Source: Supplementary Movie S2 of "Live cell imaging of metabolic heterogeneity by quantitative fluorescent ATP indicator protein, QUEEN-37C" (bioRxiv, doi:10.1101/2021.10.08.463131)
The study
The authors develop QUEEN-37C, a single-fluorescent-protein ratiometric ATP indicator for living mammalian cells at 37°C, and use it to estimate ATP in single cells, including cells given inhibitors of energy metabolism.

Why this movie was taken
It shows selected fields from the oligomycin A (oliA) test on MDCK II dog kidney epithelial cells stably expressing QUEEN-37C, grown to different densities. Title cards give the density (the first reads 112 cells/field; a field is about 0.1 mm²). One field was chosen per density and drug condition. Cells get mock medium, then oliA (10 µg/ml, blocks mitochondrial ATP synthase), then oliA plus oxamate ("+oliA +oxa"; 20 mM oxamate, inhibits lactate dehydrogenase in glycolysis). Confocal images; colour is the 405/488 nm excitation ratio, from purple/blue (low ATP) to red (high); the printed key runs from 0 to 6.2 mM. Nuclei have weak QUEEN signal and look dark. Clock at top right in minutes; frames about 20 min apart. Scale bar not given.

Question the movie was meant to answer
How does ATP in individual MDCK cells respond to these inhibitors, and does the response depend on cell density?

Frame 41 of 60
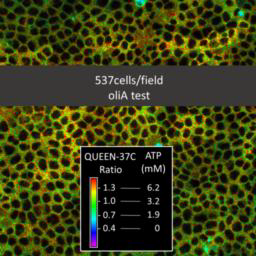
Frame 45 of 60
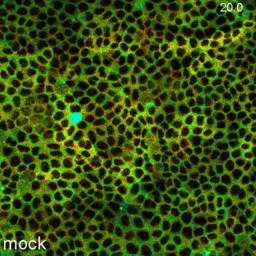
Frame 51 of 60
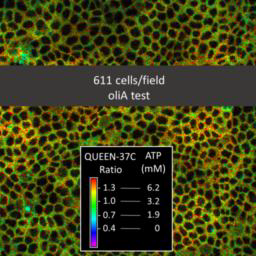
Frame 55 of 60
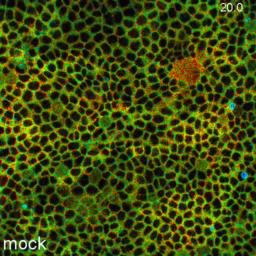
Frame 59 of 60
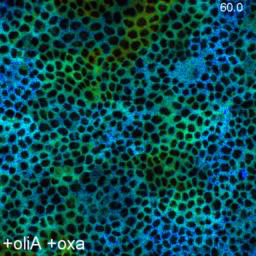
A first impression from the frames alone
Adding oxamate reverses the ATP ranking that oligomycin set. At 40 min in oligomycin, the nucleus-free patch and other groups read near 1.3. At 60 min with oxamate they are among the lowest, while many cells that had been intermediate keep roughly 0.85 to 1.0. A plain loss of supply would lower all cells and keep their order. The reversal could mean that cells already lowered by oligomycin had cut ATP use (AMPK, reduced pumping), while cells that held up were running fast, LDH-dependent glycolysis at high turnover. The 537 culture shows a weaker version: part of a chain that collapsed under oligomycin is among the groups keeping the most after oxamate. The ranking change is seen; its cause is inferred. It may be a transient in an unfinished collapse.

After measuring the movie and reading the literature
ATP-rich cells crash first when oxamate is added
In two dense kidney-cell fields with mitochondrial ATP synthesis blocked, patches of cells that had kept the most ATP were the first to lose it once lactate dehydrogenase was also inhibited, while partly depleted patches held out longer; in the field filmed every minute they then crashed too.

Limits first. The tests that would show cause (each drug singly on the same cells, lactate flux, oxamate uptake, pH during collapse) cannot be run on these movies. The reversal is clear in 2 of 8 oligomycin-first fields, and Supplementary Fig. S4 could not be displayed.

Oligomycin splits a dense MDCK sheet into islands that keep ATP and islands that lose part of it. The reader saw the order reverse after oxamate in the densest culture. That is partly right. Across 375 cells at 611 cells/field, ratios at 40 and 60 min correlate at -0.49. Of the top oligomycin decile, 31 of 37 cells end below the median, and the nucleus-free patch falls from the 99th percentile to the 16th. But the order in the lower half is simply lost (rho 0.00), and few cells keep 0.85 or more. The top group drops to the bottom; nothing more. The 537 culture is not significant.

Movie S1 shows what one late image cannot. It follows one 430 cells/field culture at about 70 s intervals. In the first frame after oxamate, 39 of 46 of the most ATP-rich cells had collapsed, against 0 of 34 of the poorest, 33 of which were unchanged. Minutes later all were at the floor. So this is a transient: a staggered collapse with the ATP-rich islands first.

It is regional. Touching cells in S1 show no reversal (+0.02; -0.40 for pairs <150 px), and below 0.85 order is kept (+0.29). Counts of cells therefore stand for a few islands. Joint adjustment for brightness before and after oxamate abolishes the correlation (0.01 and +0.15), but brightness change follows ratio change at -0.86 and -0.94, so I read that as over-adjustment.

The reader's cause, reduced ATP use in depleted cells, is not well supported alone. Regions that held show a plateau, then drop steeply within two frames. That suggests supply is lost later there. Two readings remain close. The islands may differ in dependence on lactate dehydrogenase, in line with the paper's split into glycolytic and oxidative cells; regions also differ in speed under oxamate alone. Or oxamate enters or arrives late, which the regional scale and y gradient favour. At low density and in oxamate-first sequences no reversal appears, though collapse there is finished by the first frame.

Fig. 4D plots the crossing (red traces fall before dark-blue and purple); the text read does not discuss it, and Fig. 5 covers single drugs only. The nearest paper opened is a fly wing-disc study where regions spared by antimycin lose that advantage under double block. What is left as new is the order of collapse in these islands, in two fields.

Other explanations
1. Late arrival or entry of oxamate (flow, transporter, tall sheet), about 0.35. For: regional scale, y gradient, plateau then drop, oxamate alone does little at the highest density (Fig. 4F). Against pure flow: reversal in each third of the S1 field, -0.59 after position adjustment, -0.36 for pairs <20 px at 611.
2. Depleted cells had cut ATP use (the reader's idea), about 0.15 as main cause. For: 33 of 34 lowest cells unchanged at 65.0 min. Against: low use alone predicts slow decline, but holders plateau then drop. May contribute; consumption and AMPK were not measured.
3. pH, below 0.1 for the order. Both drugs together lower pH to about 6.7 and the ratio then overstates ATP, so late absolute values are unsafe; unchanged ratio in 33 of 34 cells would need a coincidence (inference).
4. Background in dim areas, below 0.1. Brightness and ratio correlate -0.49 at 611 and -0.50 in S1, which counts against me if brightness is not driven by ATP; but brightness change follows ratio change already at the oliA step, and pre-drug brightness explains nothing (-0.48 at 611, -0.59 in S1).
5. Chance, misregistration or regression to the mean: these give rho near 0; disfavoured by null maps and registration.

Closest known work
Source preprint (opened): some cells oliA-sensitive, others oxamate-sensitive, in islands, changing with density. Same division; the same cells are not discussed through the second drug.
PMC9638854 (opened in passages), nearest outside paper: fly wing disc with an ATP sensor. Regions that hold ATP longer under antimycin do so by glycolysis; adding glycolytic inhibitors removes the difference and leaves them slightly faster to fall. Same logic; differs in tissue, drugs given together, no sequential reversal in the same cells.
PMC7900713 (opened in passages): glycolytic and mitochondrial subpopulations in breast cancer cells; no sequential order.
PMC13337203 (abstract only): glycolysis-dependent ureteric bud cells lose ATP faster than cap mesenchyme under glycolytic inhibition. PMC6456002 (title and abstract only): ATP sensors reveal the metabolic setting of single cells.
Left as new: the measured order of collapse after oxamate in oliA-treated islands, in 2 fields. Six searches (24, 25, 30, 31, 35, 36) showed no such report.

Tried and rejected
Rejected: full rank inversion (lower half rho 0.00 at 611, +0.29 below 0.85 in S1); the 537 version (p=0.06; 19 of 37); 'many cells at 0.85-1.0' (95th percentile 0.78). Disfavoured: drift, duplicate frames, chance overlap, simple position gradient, cell area, pre-drug brightness, and slow burn-down by low ATP use as the sole cause. Came out against me: joint brightness adjustment (0.01 and +0.15), no reversal between touching cells in S1 (+0.02), y gradient (0.54), absence in 6 of 8 oliA-first fields. Not run: single-drug comparison in the same cells, pH, uptake, ATP-insensitive sensor, Fig. S4.

